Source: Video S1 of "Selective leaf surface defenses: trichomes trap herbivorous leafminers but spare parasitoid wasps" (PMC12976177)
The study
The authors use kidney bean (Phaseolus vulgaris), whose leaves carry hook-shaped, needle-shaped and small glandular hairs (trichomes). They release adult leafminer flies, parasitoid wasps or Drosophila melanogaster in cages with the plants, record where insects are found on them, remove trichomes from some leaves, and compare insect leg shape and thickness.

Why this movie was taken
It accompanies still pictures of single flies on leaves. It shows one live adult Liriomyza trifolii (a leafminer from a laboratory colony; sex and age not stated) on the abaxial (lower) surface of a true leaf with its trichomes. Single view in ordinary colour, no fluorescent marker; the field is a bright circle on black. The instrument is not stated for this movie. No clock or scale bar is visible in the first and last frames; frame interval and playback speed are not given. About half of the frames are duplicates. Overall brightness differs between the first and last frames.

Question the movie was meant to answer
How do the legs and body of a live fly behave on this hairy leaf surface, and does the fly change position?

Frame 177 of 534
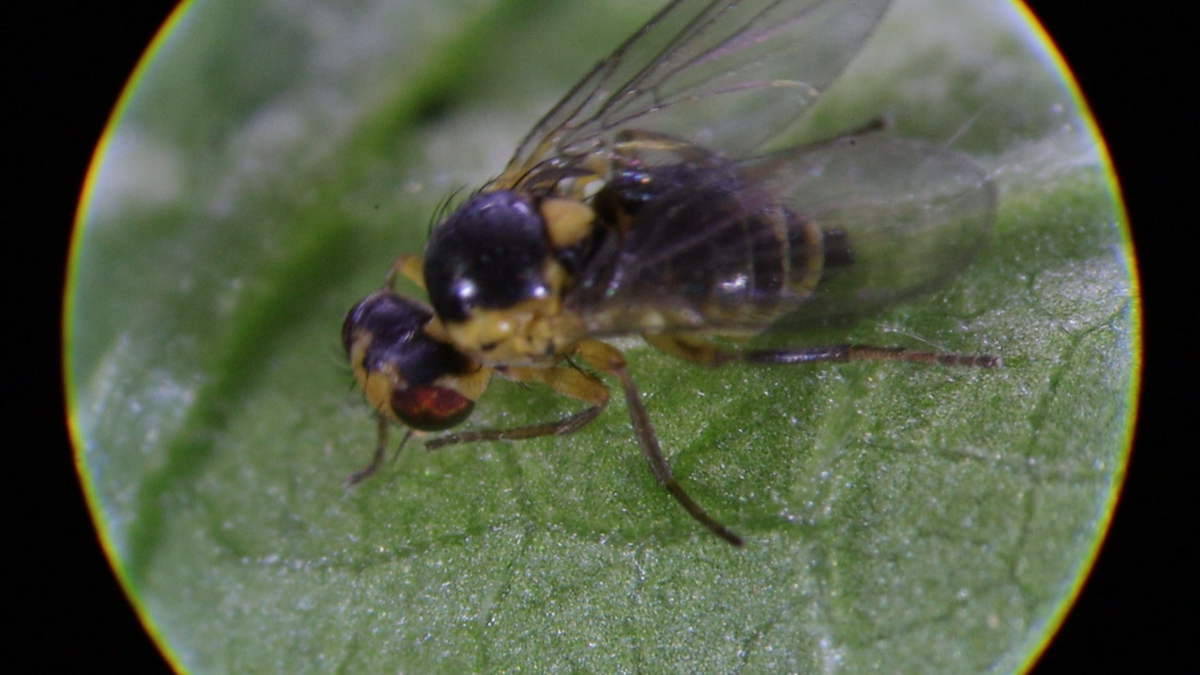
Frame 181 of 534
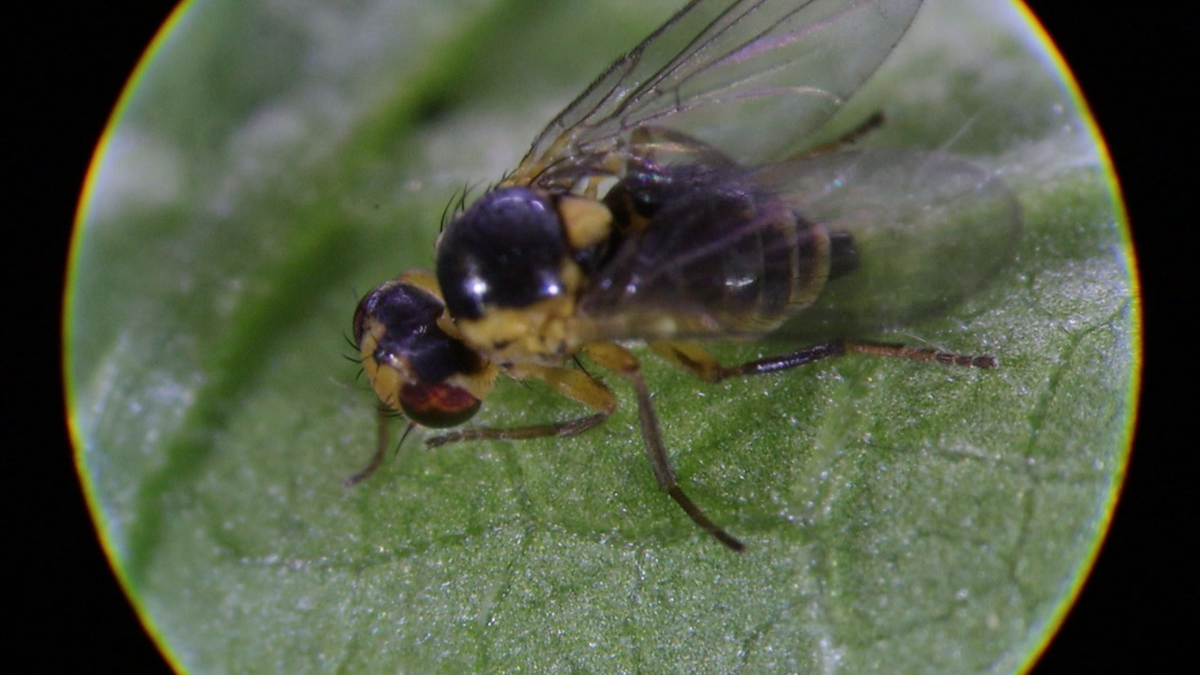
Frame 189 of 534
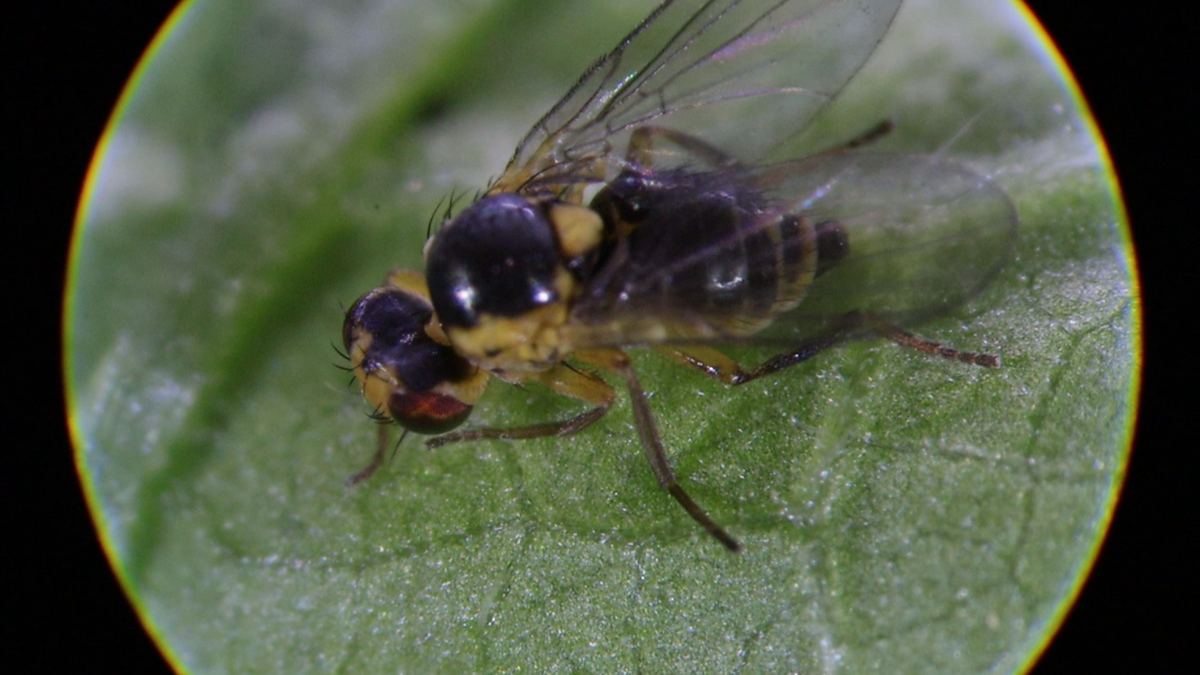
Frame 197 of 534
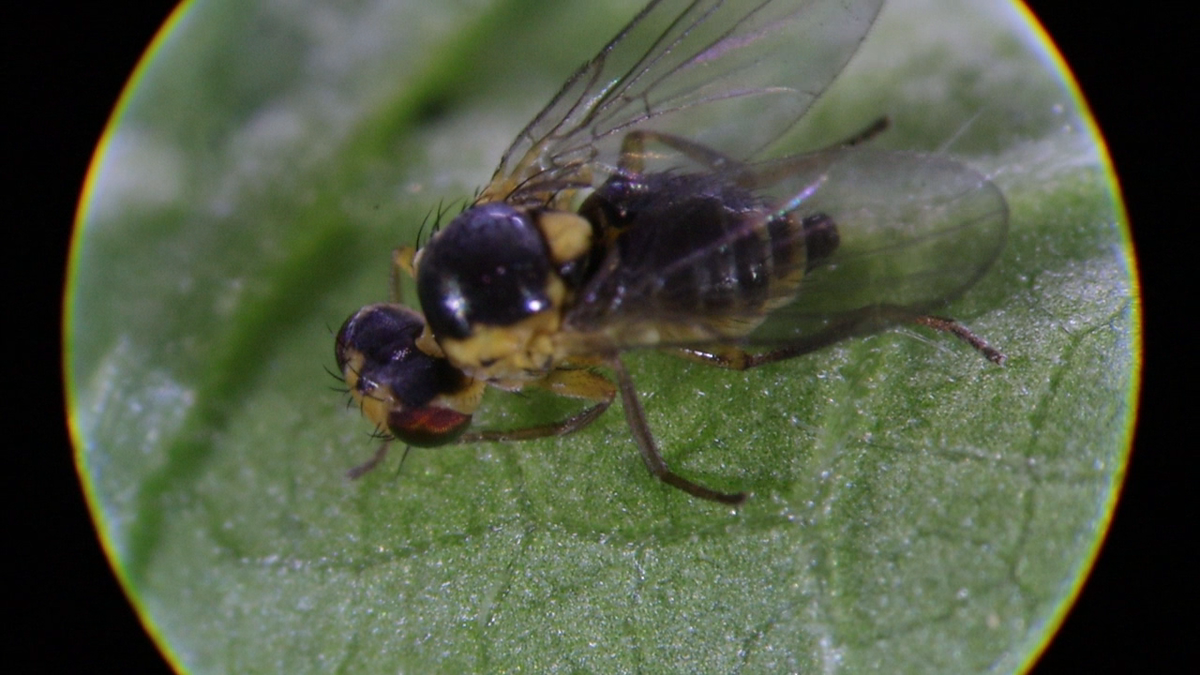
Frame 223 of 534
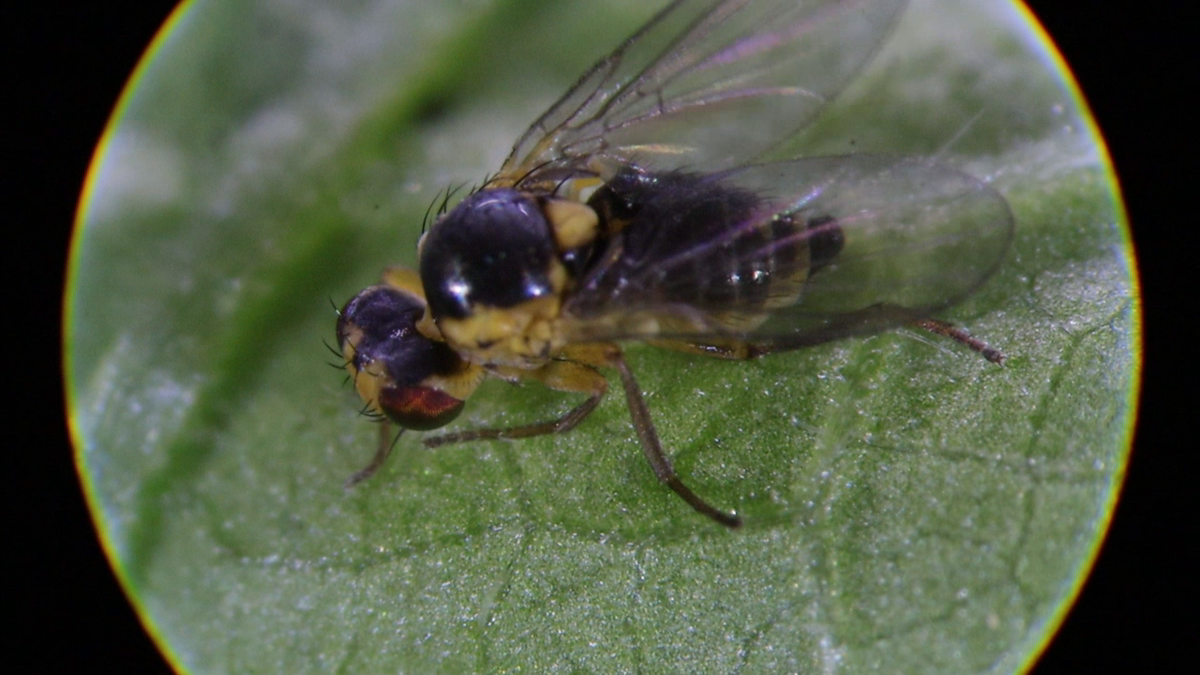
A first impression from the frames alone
Held and free feet fall largely into opposite walking tripods, as if the gait stalled at one stance-to-swing change. In the frames, the near forefoot and near hind foot never release. The near midleg tarsus repeatedly changes place (197, 223, 237, 517, 533), the leg behind the far wing swings freely, and the far forefoot slides slightly and returns. Known biology: walking insects often alternate two tripods, with near fore, near hind and far mid in one and near mid, far fore and far hind in the other. Inference: if the leg behind the far wing is the far hind leg, the two firmest feet share a tripod and the two most mobile legs belong to the other. A fly whose stance tripod cannot unload would keep swinging the other one without advancing. This explains the mixture of free and fixed legs better than random snagging of each leg. The far midleg is not identified, so the pattern is incomplete.

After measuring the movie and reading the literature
Trapped fly's held feet show no gait pattern
One leafminer fly on a hairy bean leaf keeps three of its five visible feet nearly still while the other two legs move, but the held feet come from both walking tripods and the two moving legs mostly do not swing together, so the clip gives no positive support for a gait frozen mid-step.

The limits come first. This is one fly, one view, no clock and no control movie, and the far midleg is never identified. Whether held feet group by tripod cannot be tested from it; only consistency can be checked.

The fly stays put. Its thorax rocks over 30 x 27 px in bouts but ends about 2 x 11 px from where it began. Of five visible feet, three are nearly still: the near forefoot (tip within 2.3 x 3.6 px), the near hind claws (11.5 x 8.5 px while the tarsus pivots) and the far forefoot (3 x 11 px after frame 20). Two legs are mobile. The near midleg toe jumps about 60 px, while its tibia-tarsus joint moves only 10 x 15 px. The leg behind the wing moves about 100 px; a few hand-measured proportions and its colour suggest it is the far hind leg.

So the list of held and free legs is mostly right, but the tripod reading is not supported. The far forefoot belongs to the supposedly free tripod, yet is as fixed as the near hind claws. Two mobile legs out of five fall in one tripod by chance in 4 of 10 pairs. In 4 of 4 near-midleg lifts the wing-side foot was stationary, and in 3 of 4 wing-side swings the midleg tip moved 6 px or less vertically. A repeated swing of one tripod should move both together.

One measurement goes against full independence: in 3 of 4 wing-side swings, the midleg had just lowered or was lowering. The midleg tip also follows the body (r 0.70 and -0.64). The legs share timing within a struggle, but it is not shared swing.

The simplest cause is leg-by-leg holding. A pale hook-like structure crosses the near fore tarsus. Its head moves with the tarsus (slope 0.87) and its outer tail about half as much (0.49), as an anchored, bending hook would. That is an inference; on the other two held feet no hook is resolved, and active grip remains possible.

The authors' legend already describes a fly trying to escape after its leg is caught by a hook, and Fig. 6 shows hooks at the tibia-tarsus region. An earlier study of the same fly and plant reports fore, middle and hind legs pierced and violent struggling. Fig. S3, the companion stills, could not be opened. What is left as new is a one-fly leg record that does not favour the tripod idea.

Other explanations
1. Gait stalled with one tripod held (the proposal), about 6%. For: 2 of 2 clearly mobile legs fit one tripod if the wing-side leg is the far hind. That identity is probable: tarsus/tibia 1.04 and 1.21 (2 frames) against 1.06 near hind (1 frame) and 0.72 near mid (1 frame), plus an orange, dark-tipped tarsus like the near hind (hand-read, foreshortened). Also for: timing links between the two mobile legs in 3 of 4 swings. Against: two mobile legs out of five share a tripod by chance in 4 of 10 pairs; the far forefoot of the 'free' tripod is held; in 4 of 4 near-midleg lifts (194-197, 229-236, 251-255, 500-503) the wing-side tip is stationary, and in 3 of 4 wing-side swings (8-10, 280-285, 479-485) the near midleg moves only 6 px or less vertically. Only 217-222 overlaps, with the midleg going to its lower position.
2. Active grip and bracing of the held feet, without hooks on most of them, about 14%. For: no hook resolved at near hind or far forefoot; far forefoot slides and returns; long pauses. Against: the hook-like structure at the forefoot, and repeated body excursions with no net advance.
3. Passive leg motion from body rocking as the whole account, about 5%. For: midleg tip correlates with thorax. Against: wing-side leg swings of up to 100 px.

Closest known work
Nearest: PMC5705610 (opened): same fly, same plant, video on the ventral leaf surface; landing traps fore, middle and hind legs, trichomes pierce pretarsi and intersegmental membranes, flies 'violently struggle'. Same: leg entrapment and struggling. Left as new: only a leg-by-leg position record for one fly, with a negative result on tripod grouping. PMC12976177 (source, opened): entrapment, no leg pattern. PMC7932689 (opened): tripod gait in freely walking Drosophila; no trapping in passages read. PMC5740276 (opened): unloading promotes stance-to-swing in stick insects; background for the proposed mechanism. PMC5665471 (search result only, not opened): force to pierce bed bug tarsi.

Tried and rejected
Template tracking of the near midleg tip lost the rotating foot; replaced by darkness-based detection, which agrees with the hand-seen positions, except a detector jump in x at 502-503 (the lift itself is visible). The same detector failed on the hind tip, so claws were hand-read. Frame 274, where the near hind tarsus looks ghosted, was checked as a possible release; the foot is in place in 273 and 275 and the frame looks blurred between postures. I dropped 'leaf-fixed' as proof that the pale structure is a trichome, after a check showed its head moving with the tarsus. The wing-side leg was not tracked automatically because wings cross it; its swing frames are read by eye, and it is hidden at about 223-224, so small moves could be missed.

